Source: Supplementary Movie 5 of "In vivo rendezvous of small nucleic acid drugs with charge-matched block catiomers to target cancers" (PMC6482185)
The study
The authors mix small nucleic acid drugs, such as siRNA, with a Y-shaped polymer (two PEG arms plus a short positively charged polylysine chain) to form small ion-pair complexes, and test how these behave in living mice.

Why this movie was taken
It is a test of siRNA integrity in the bloodstream. The siRNA carries two dyes on its antisense strand, Alexa 594 (3' end) and Alexa 647 (5' end). With both dyes close together, 561 nm excitation gives a high FRET signal (A647 relative to A594); when the siRNA is cut and the dyes separate, the signal falls. The complex (amine/phosphate ratio 10, 24 µg siRNA per mouse) was injected intravenously into an anaesthetised BALB/c mouse, and blood vessels in the earlobe dermis were filmed by intravital confocal microscopy. Single panel. Colour probably shows FRET on a rainbow scale (magenta high, blue low), as stated for a companion movie but not for this one. Printed clock 0 to 120 min; the exact injection time on it is not stated. Scale bar 100 µm.

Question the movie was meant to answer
What happens to the FRET signal of the injected siRNA in the vessels over time?

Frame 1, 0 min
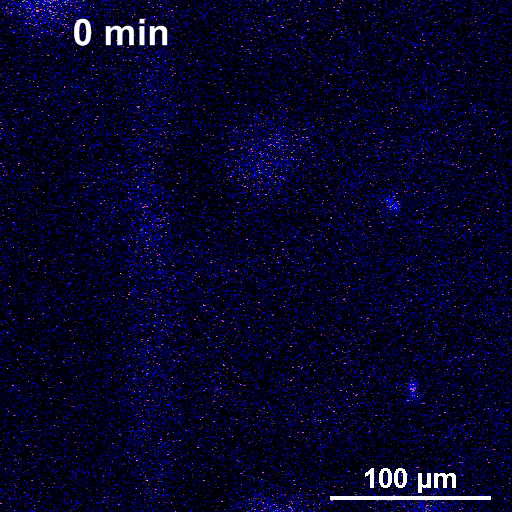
The earlobe dermis carries a shallow bed of arterioles, capillaries and venules, whose flowing plasma will bring the injected siRNA into view. Blood is hostile to naked siRNA: in other work, serum nucleases cut it and the kidney filters it out within minutes. Here the siRNA's phosphates pair with the short polylysine segment of the Y-shaped polymer, and the two PEG arms should hinder nuclease access. That pairing is reversible, so the complex probably exchanges partners with free polymer and competes with plasma proteins and salts. Because both dyes sit on one antisense strand, high FRET reports that this strand is still intact. It does not by itself show that the polymer is bound or that the duplex is whole, and total brightness would reflect how much remains in circulation.

At clock 0 the vessels hold no detectable siRNA: no branching network stands out, and the few extreme ratio values are isolated pixels, as expected from noise where photons are scarce. The tissue gives only weak background, in a faint band about 30 µm wide, some diffuse patches about 40 µm across, probably autofluorescent hair follicles or glands, and two cell-sized spots. The band could be an unfilled vessel, but I cannot tell. This looks like the baseline before the dose arrives.

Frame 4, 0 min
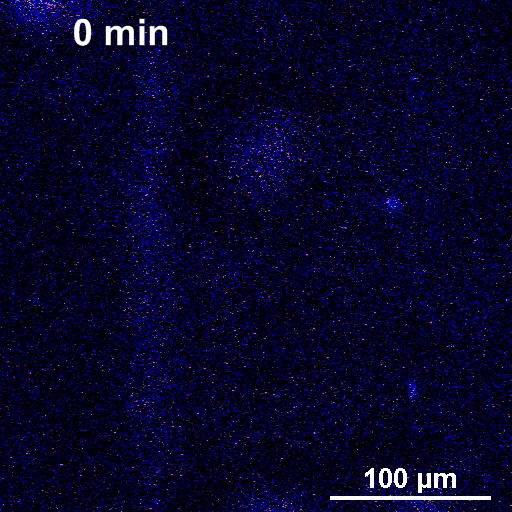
The dermal vessels still carry no detectable siRNA: no branching network has appeared, and the faint band, the diffuse patches and the two cell-sized spots keep their places and roughly their brightness, with differences no larger than the flicker from one moment to the next. An arriving intravenous dose should reach the ear within a few circulation times, which in a mouse are only seconds each, and would fill connected lumens together, so the complex has probably not yet been injected.

The spots stay put, which argues against freely flowing blood cells and fits resident cells or fixed autofluorescent structures, though a stalled cell is not excluded. The steady background gives a reference for judging the later signal: any FRET that rises inside vessels can be credited to the dose, whereas the scattered high-ratio pixels, which change position each time, say nothing about siRNA integrity.

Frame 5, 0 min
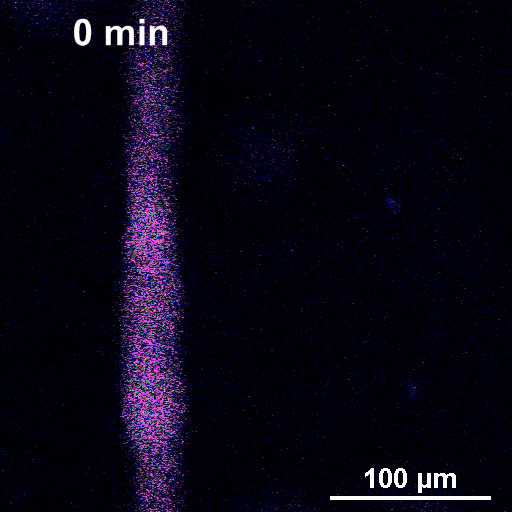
The siRNA dose has reached the ear: plasma carrying it now fills a straight dermal vessel about 35 µm wide, a calibre that fits either a small venule or an arteriole. The lumen went from background to strongly labelled while the clock still read 0 min, as expected for a bolus spread by the heart within a few circulation times. The vessel lies on the faint band noted before, so that band was probably this vessel before filling; no other vessel has filled yet.

Roughly half of the luminal signal sits at the high-ratio end and about four tenths at the low end. With dye only just arriving, that mixture probably reflects few photons over tissue background rather than cleaved strands, so integrity cannot be judged from this moment alone. Signal drops sharply at the vessel's edges, so no leakage into the dermis is evident yet. Brightness varies along the vessel, perhaps from vessel depth or incomplete mixing. The fixed dermal background falls to under a third of its earlier level as dye arrives, which shows that display brightness is rescaled to the brightest signal, so brightness before and after arrival is not directly comparable.

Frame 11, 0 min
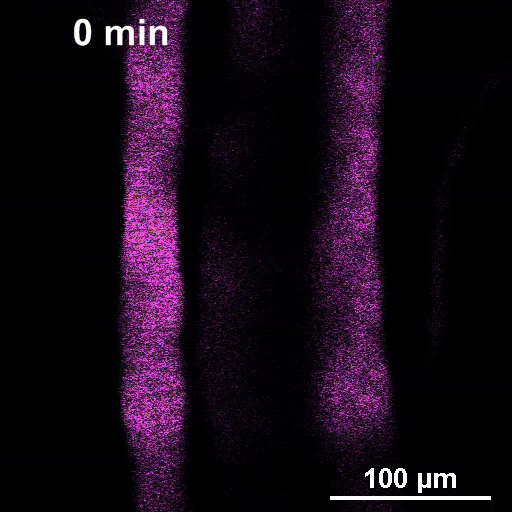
The siRNA is now passing from the arterial to the venous side of the ear's circulation, and the order of filling identifies the vessels. The straight vessel that filled first is probably an arteriole. A curved vessel about 9 µm wide, of capillary calibre, lit faintly next. Some 20 s after the arteriole, a roughly 40 µm band parallel to it went from dark to strongly labelled, as expected of venous blood that has crossed a capillary bed.

A fainter, patchy band between these two began to appear last. The two late bands could be separate venules, or the margins of one broad venule whose core still carries unlabelled blood. A dark strip separates the fainter band from the arteriole, which argues against leakage.

The arteriole's ratio moved from mixed to about nine tenths high within 5 s as its signal strengthened, so the earlier mixture was photon-limited and not cleavage. The late-filling band also shows a high ratio, so the antisense strand appears largely intact after this first passage.

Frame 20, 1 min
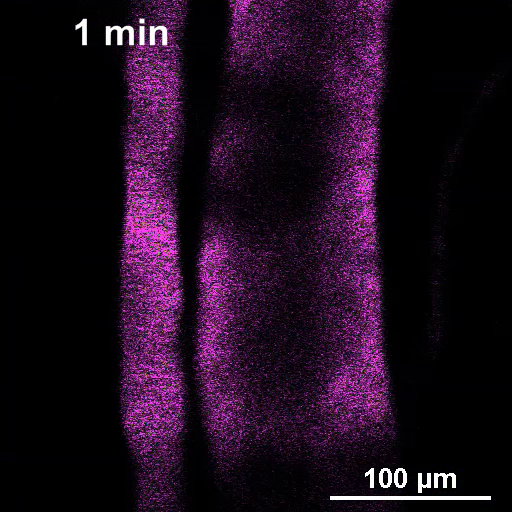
The draining venous blood is now filling with siRNA from the walls inward. The two late-filling bands are best read as the margins of one venule, about 100-115 µm wide: their outer edges are sharp, but signal fades gradually toward the middle, with no wall there. The margin far from the arteriole filled first; in this interval the margin nearer the arteriole about doubles in brightness, and the core follows from almost nothing. Venous flow is laminar, so tributaries entering from the sides probably deliver labelled blood along the walls, while the core still carries blood returning by longer routes. A companion movie of another mouse's ear shows a venule filling in the same margins-first order. Leakage between two vessels fits less well, since the narrow gap beside the arteriole stays dark. Some dark areas keep their position and may be shaded by overlying follicles or glands rather than unfilled.

The ratio stays high in arteriole and venule, so the circulating antisense strand is still largely intact. One minute is too early to credit the polymer with protecting it.

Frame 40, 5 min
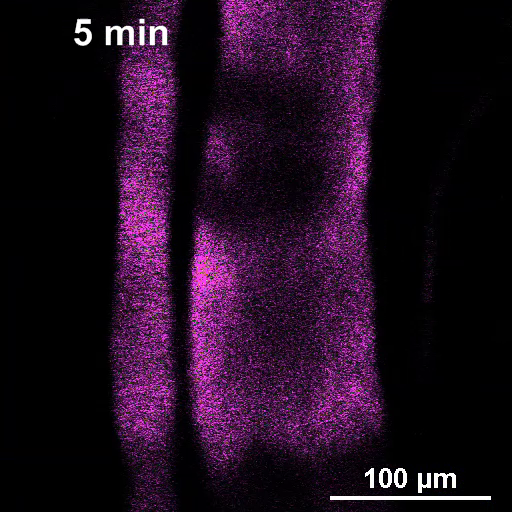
The siRNA keeps circulating with its antisense strand largely intact: from 1 to 5 min, arteriole and venule both hold a high FRET ratio and clear luminal signal, with no shift toward low values. In the companion movie of naked siRNA, vessel signal more than halves within about 2 min, so persistence here begins to fit protection by the polymer, although that movie follows a single dye in another mouse and does not report cutting. A ratio near the top of its scale could also hide small losses. The dermis and the gap between the vessels stay dark, so no leakage is evident.

The venule's core about doubles in brightness, mostly by 2 min, completing the wall-first filling. It then stays dimmer than its margins long after blood should have mixed, so something else maintains that pattern. Red cells could absorb light through a thick lumen, but venules in the companion movies become evenly bright, so red cells alone are a poor explanation. The main dark patch overlies the site of a diffuse autofluorescent patch seen before injection, which fits shading by a follicle or gland; vessel depth may dim the rest. One venular margin brightens while the arteriole does not, probably a slight tissue or focus shift.

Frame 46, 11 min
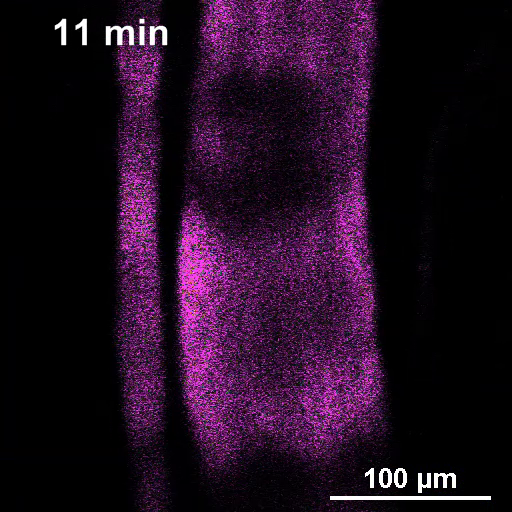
The arteriole is constricting while the siRNA in it stays intact. Its lumen narrows from about 35 to 26 µm, slowly at first and mostly between 9 and 11 min. The outer wall nearly holds its place while the wall facing the venule moves inward. The thin-walled venule widens slightly into the freed space, so the dark gap between them persists. With the venule's far wall nearly fixed, simple tissue drift explains this poorly, though a focus change could contribute.

This probably reflects contraction of smooth muscle, strengthening the arteriole identification. Sympathetic tone, ear cooling, waning anaesthesia or spontaneous vasomotion could all cause it; nothing ties it to the polymer. If the calibre change is real, local resistance should rise steeply.

The ratio stays high in both vessels, so cleavage of the antisense strand is not evident by 11 min. Luminal brightness cannot measure clearance, because the display follows the brightest signal, but the dermal background remains suppressed, which argues against a large fall in circulating dye. The arteriole looks about a fifth dimmer, perhaps because it is thinner or out of focus.

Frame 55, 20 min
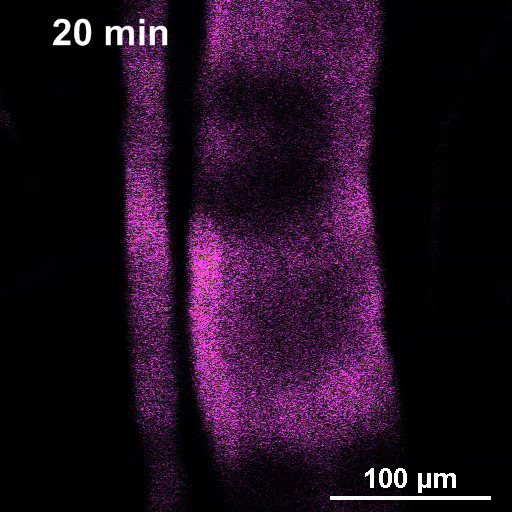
The siRNA is still circulating as largely intact antisense strands at 20 min: arteriole and venule keep a high FRET ratio, with at most a few per cent low-ratio pixels. Ratio alone could miss some cutting, because short fragments filter quickly through the kidney and would leave mostly intact strands behind. That loss should dim the vessels, but the rescaled display cannot measure dimming here. Two things suggest the loss is modest so far: the dermal background stays suppressed beside the vessels, and in the companion movie of single-dye siRNA in the same complex, vessel signal is still near its early level at about 20 min. Probably the PEG arms both hinder nucleases and make the complex too bulky for easy glomerular filtration; association with plasma proteins could also slow its loss.

The arteriole stays narrowed at about 27 µm rather than reopening. This fits sustained smooth-muscle tone better than a brief vasomotion cycle, although a lasting focus change remains possible. Both vessels shift sideways together by about 5 µm with little change in width, so the ear tissue moved rather than the vessels reacting. The dermis remains dark, with no detectable leakage.

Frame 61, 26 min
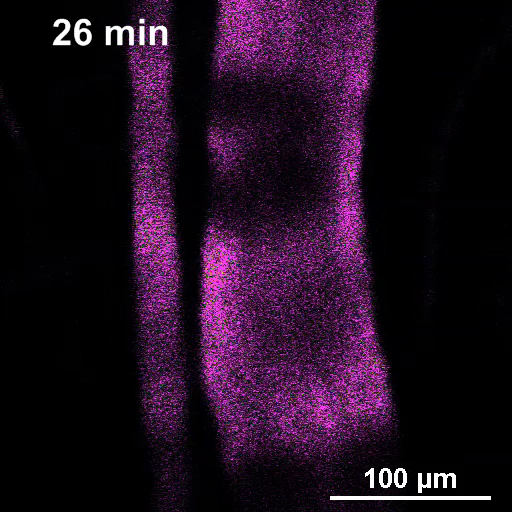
The venule is now narrowing while the siRNA in it stays intact. Its width falls progressively from about 116 to 104 µm over the six minutes, with both walls drawing inward. The arteriole shifts sideways by roughly 5 µm but keeps its 27 µm calibre. The venule's near wall moves with that drift, but its far wall moves the opposite way, so drift alone cannot explain the change, and the gap between the vessels widens only slightly.

Sustained arteriolar tone could lower downstream pressure and let the compliant venule recoil; sympathetic contraction of venular smooth muscle is another possibility. An optical section slipping off the venule's midline would look similar, and vessel width alone cannot exclude it.

The ratio stays near the top of its range in both vessels, so circulating antisense strands still look largely intact at 26 min, probably through polymer shielding, though free and bound siRNA cannot be told apart here. The dermal background is still as suppressed as at 1 min, so there is no sign of a large loss of dye. The widened gap stays dark, showing no detectable leakage.

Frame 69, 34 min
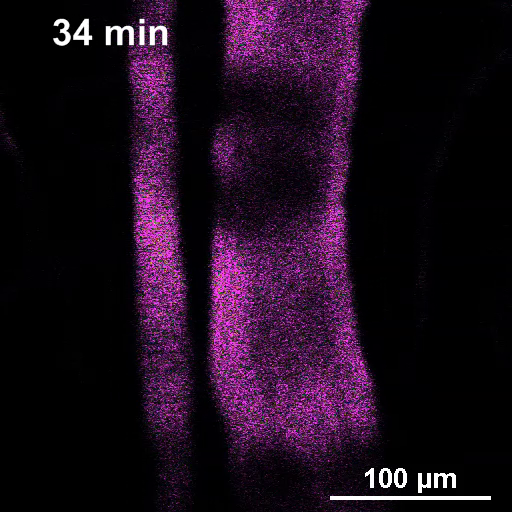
The venule keeps narrowing, from about 106 to 89 µm at mid-length, while the arteriole partly reopens, from about 27 to 29 µm. Both venular walls draw inward gradually, and the dark gap persists even as the arteriole's venule-facing wall moves outward. This weakens my earlier suggestion that sustained arteriolar tone was lowering venular pressure, because a relaxing arteriole should, if anything, refill the venule. Contraction of venular smooth muscle, or changed drainage elsewhere in the ear, now fits better. The faint capillary beyond the venule's far wall also shifts toward it, as if surrounding tissue follows, but a sinking focal plane could similarly alter both calibres.

The siRNA keeps a high FRET ratio in both vessels, so circulating antisense strands still look largely intact at 34 min. How much of the dose remains cannot be read from luminal brightness, because the display is rescaled. Neither calibre change affects the ratio, which supports reading it as strand integrity. The dermis shows no detectable leakage.

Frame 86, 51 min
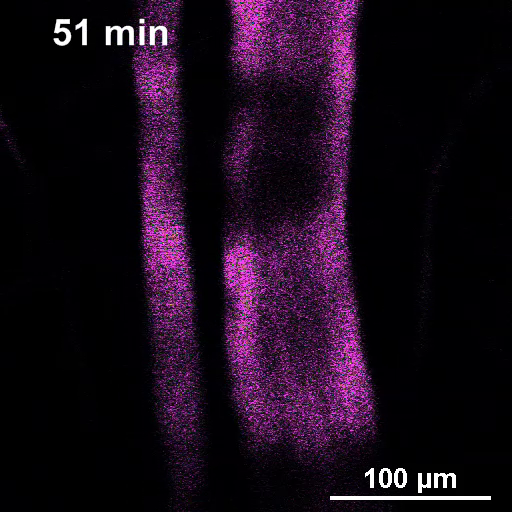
The antisense strand is still circulating largely intact at 51 min, but less of it is probably in the plasma. Arteriole and venule both keep a ratio near the top of its range. At the same time the low-ratio dermal background re-emerges, roughly four-fold from a very low level, and low-ratio specks in the arteriole rise from about 4 to 8%. A display scaled to the brightest signal would produce both if the vessels dimmed against constant tissue autofluorescence. In the companion movie of single-dye siRNA in this complex, vessel signal at about 50 min is down by some 15-30%, which agrees. Slight cleavage could add to the specks, but it need not be invoked. Sustained integrity with slow loss further fits polymer shielding from both nucleases and renal filtration, without showing how long any one siRNA stays bound.

The venule narrows gradually from about 87 to 78 µm at mid-length. The arteriole shifts about 5-7 µm toward it at nearly constant calibre, about 28 µm, so its partial reopening has stalled. The arteriole is not pressing the venule, because the dark gap widens. Slow venular contraction or reduced filling could explain this, but tissue drift and a slipping focal plane probably contribute. The dermis gains no high-ratio signal, so leakage of intact siRNA is not detectable.

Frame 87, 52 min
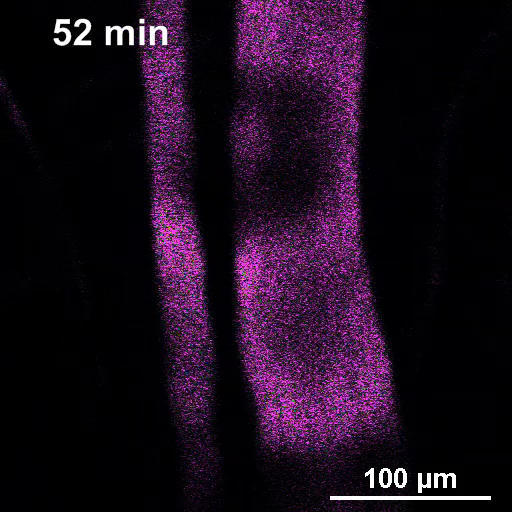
The siRNA's antisense strand remains largely intact at 52 min: both vessels keep a high ratio, with only a small minority of low-ratio pixels, while the section through the ear changes abruptly. Within a minute, both vessels and the faint capillary beyond the venule shift the same way, most by about 6-8 µm and the venule's far wall by about 12 µm, so the tissue moved, probably through a small ear movement or a stage or focus adjustment.

The venule also widens at mid-length, from about 78 to 82 µm, because its far wall moves furthest; the arteriole's calibre barely changes. A width change arriving together with a sudden shift of everything in view points to a different section through the venule more than to dilation, though brief relaxation is possible. This weakens my preference for venular contraction, since a changing section could explain part of the earlier narrowing.

The venule's margins dim slightly against its core, but no more than they vary from minute to minute, so this says nothing about clearance. The gap between the vessels stays dark, with no detectable leakage.

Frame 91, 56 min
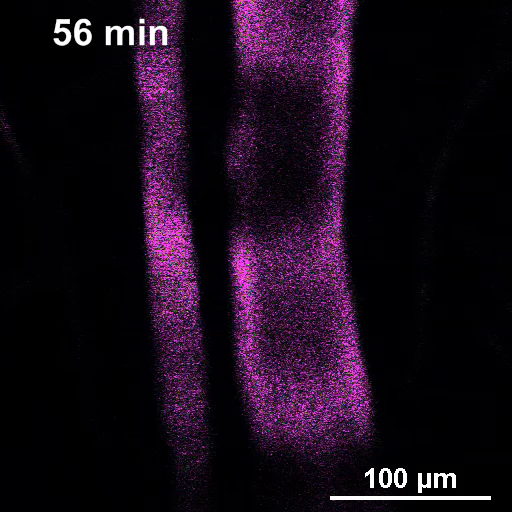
The ear largely settles back after its sudden displacement, and the siRNA's antisense strand still circulates largely intact at 56 min: the FRET ratio stays near the top of its range in arteriole and venule. This extends the evidence against rapid cleavage, though the scale may hide small losses.

Between 52 and 54 min the arteriole and the capillary beyond the venule return most of the way to where they lay before the jump, as does the venule's far wall, which moves back by about 13 µm. The jump was therefore transient, probably a brief movement of the ear. The venule's near wall does not return with them, so the lumen ends about 10 µm narrower than at 52 min, near 72 µm, while the arteriole keeps its 29-30 µm calibre. Part of the apparent narrowing simply undoes the widening at 52 min, but the venule is also some 5 µm narrower than just before the jump, so its slow narrowing continues. Venous recoil or contraction, or a changed section through a curved vessel, could account for that remainder; vessel width alone cannot decide.

Brightness of the core and margins varies only within its usual range and is not evidence about clearance. The dermis gains no high-ratio signal, so no leakage of intact siRNA is detectable.

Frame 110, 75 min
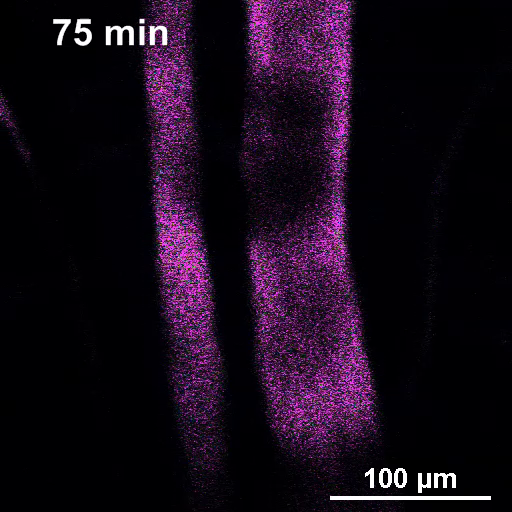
The siRNA's antisense strand still circulates largely intact at 75 min: arteriole and venule keep a high FRET ratio, although low-ratio specks now make up about 7-9% of the lit lumen, two to three times the share at 1 min. Once the dermal background is allowed for, the vessels' average ratio has not moved, so the specks probably reflect weaker signal over tissue background more than cleavage. The venule's margin nearer the arteriole weakens overall and flickers from minute to minute while the rest of the lumen does not fade with it, so it is poor evidence of clearance; brightness on a rescaled display cannot settle how much dose remains. Persistence of intact strands beyond an hour further fits polymer shielding.

The venule narrows again, from about 71 to 63 µm at mid-length, mostly after 62 min, while the arteriole stays near 30 µm. The arteriole and the capillary beyond the venule both shift the same way, by about 4-10 µm, so the ear drifted; the venule's near wall moves further than either and its far wall moves less, so the lumen really narrows relative to them. Venous contraction, reduced filling or focus slip all remain possible. A small vessel beyond the arteriole brightens as drift carries more of it into view, so better perfusion need not be involved. The dermis shows no detectable leakage of high-ratio siRNA.

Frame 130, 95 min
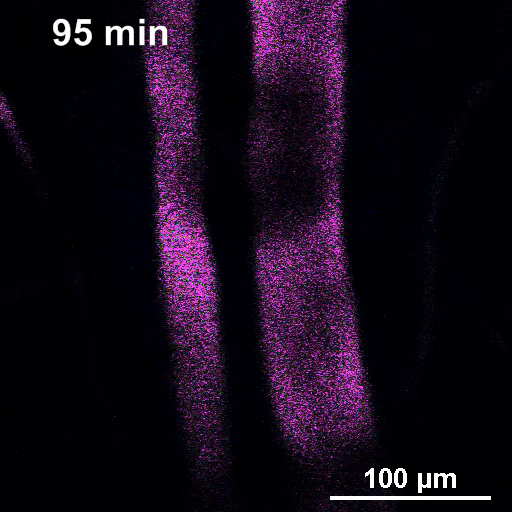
The antisense strand that remains in circulation is still largely intact at 95 min. Arteriole and venule keep a FRET ratio near the top of its range, with the share of low-ratio specks little changed, around 8%. The arteriole's brightest segment looks unfaded, but the display is scaled to it, so this cannot exclude clearance. The low-ratio dermal background nearly doubles over these 20 minutes, as expected if the vessels are dimming against steady autofluorescence; in the companion movie of single-dye siRNA in this complex, about 60% of the early vessel signal is left at this time. Any polymer that dissociates is probably replaced from the free pool quickly enough to keep the siRNA shielded, but the movie cannot show that exchange directly.

The venule narrows further, from about 61 to 54 µm at mid-length, gradually. This time the arteriole and the capillary beyond the venule nearly hold their places, and the arteriole stays around 31-33 µm, so sideways drift explains little. The venule in the companion mouse also narrows substantially, so venous tone or reduced filling gains support, although a slipping optical section could still contribute. The gap between the vessels brightens only along with the rest of the dermis and stays low-ratio, so leakage of intact siRNA remains undetectable.

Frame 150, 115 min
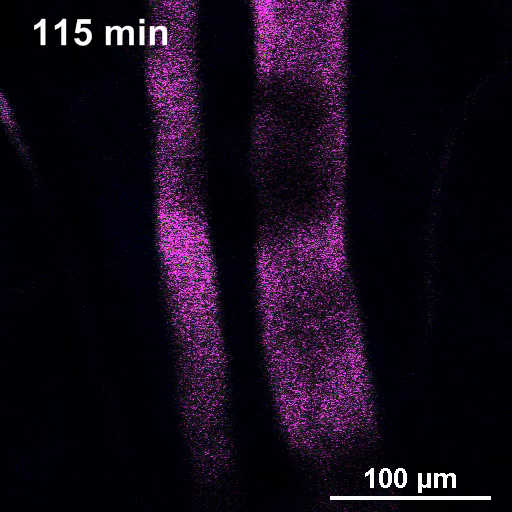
The antisense strand remaining in the plasma is still largely intact at 115 min. Arteriole and venule keep a FRET ratio near the top of its range. Low-ratio specks reach about 8-12% of the lit lumen, but the average ratio is unchanged once the rising dermal background is allowed for. That background has grown by nearly half again since 95 min and carries a low ratio. It partly regains the pattern of fixed autofluorescence seen before injection, so the vessels have probably dimmed and the display has been stretched to match. The unfaded look of the arteriole and venular margins is therefore no measure of retained dose. Nearly two hours of integrity fits continued polymer shielding from nucleases. Cut strands cleared quickly by the kidney could still hide from the ratio.

The venule's narrowing has stopped: it holds about 55-56 µm at mid-length while the arteriole stays near 32 µm. Venous tone or filling may have reached a new steady state, or the focal plane may have settled; the plateau does not separate these. The venule's dark patch keeps its place despite continual flow, which again fits shading by fixed tissue above. The dermis gains no high-ratio signal, so leakage of intact siRNA is not detectable.

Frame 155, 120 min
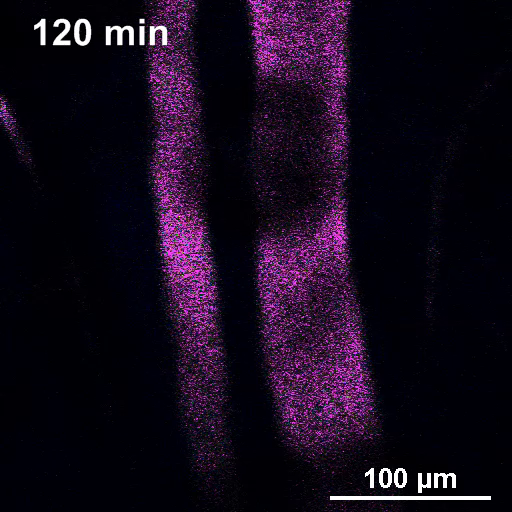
The siRNA's antisense strand is still circulating largely intact when the movie ends at 120 min. Arteriole and venule keep a FRET ratio near the top of its range, with roughly 7-9% low-ratio pixels. Bright patches along the venule's margins come and go between minutes without any change in ratio.

The vessels are also steady: the venule stays near 55-57 µm at mid-length and the arteriole near 32 µm, so the plateau continues. The gap between them shows only the low-ratio background now present across the dermis, about a fifth of its pre-injection display level, with no high-ratio signal to suggest leakage of intact siRNA.

Two hours of high FRET fits a polymer that repeatedly re-pairs with the siRNA and keeps nucleases away, though exchange itself is not visible and there is no dual-labelled naked control here. How much dose remains needs calibrated intensities: the re-emerging background points to gradual clearance, and in the companion movie of single-dye siRNA in this complex, vessel signal is down to about half by 120 min. Sense-strand cutting and small antisense losses would also escape this readout.

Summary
The siRNA pairs reversibly with short polylysine segments whose PEG arms should hinder nucleases and renal filtration. Before dosing, the ear showed only weak background. During clock 0 min, labelled plasma filled a 35 µm vessel, probably an arteriole, then a faint capillary and, about 20 s after the arteriole, the margins of a parallel venule. By 1 min the venule carried siRNA across about 115 µm, and high FRET indicated largely intact antisense strands.

That ratio persisted to 120 min while the vessels changed. The arteriole narrowed to about 26 µm by 11 min, then partly reopened to 32 µm. The venule narrowed from about 20 min, reaching 54-57 µm by 95-120 min, through changed tone, reduced filling or a slipping optical section; a sudden ear displacement at 52 min largely reversed by 54 min. Wall-first filling explains the venule's first minutes but not its lasting dim areas, where overlying tissue fits better than red-cell absorption. From about 40 min the low-ratio dermal background re-emerged, reaching about a fifth of its pre-injection display level. The display follows the brightest signal, so this probably reveals gradual dimming of the plasma. No high-ratio signal entered the dermis, so leakage of intact siRNA was not evident.

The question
The circulating siRNA keeps a high FRET signal in the vessels for two hours. The frames at 1, 26, 56 and 120 min show this, against the pre-injection baseline at 0 min. Low-ratio pixels rise slowly from about 3% to 7-12% of the lit lumen, but the average ratio is unchanged after allowing for background. Far more low-ratio pixels appeared in the first weak arriving dye and vanished within seconds, so weak signal can explain them. The movie answers the qualitative question: the antisense strands still in circulation stay largely intact.

It does not show that the dose is retained. In the companion movie of single-dye siRNA in this complex, vessel signal falls to about half by 120 min, whereas naked siRNA more than halves within about 2 min; elsewhere, free siRNA largely disappeared from mouse ear vessels within 30 min (PMC10881965). Those comparisons report persistence, not cutting. There is no dual-labelled naked control or calibrated ratio, and the colour scale is inferred. Small losses could hide at the top of the scale, rapidly cleared fragments would escape view, and sense-strand cutting is not reported. Polymer binding and exchange cannot be measured here.

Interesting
First, the venule loses about half its apparent width while the arteriole partly reopens, and the gap between them widens from about 10 to 26 µm. A venule in the companion mouse given the same complex also narrows, by roughly 40%, which makes focus slip alone less likely. Venous contraction or falling filling under anaesthesia are candidates; I have moderate confidence. Repeated z-stacks, flow measurements and vehicle-injected mice would test it.

Second, the venule's persistent dark patch overlaps a diffuse autofluorescent patch seen before injection, and it stays put while the venule's walls move. A hair follicle or gland probably shades the vessel, so dimness there need not mean less siRNA. I am moderately confident; depth stacks with a plasma dye and tissue stain would test it.

Third, as the dermis re-emerges it carries a low ratio and partly regains its pre-injection pattern. Stretching of the display over steady autofluorescence is the likeliest cause, but slow entry of cleaved or dim siRNA into the tissue would also look low-ratio. Confidence is moderate; the raw donor and acceptor channels at fixed scale would separate these.

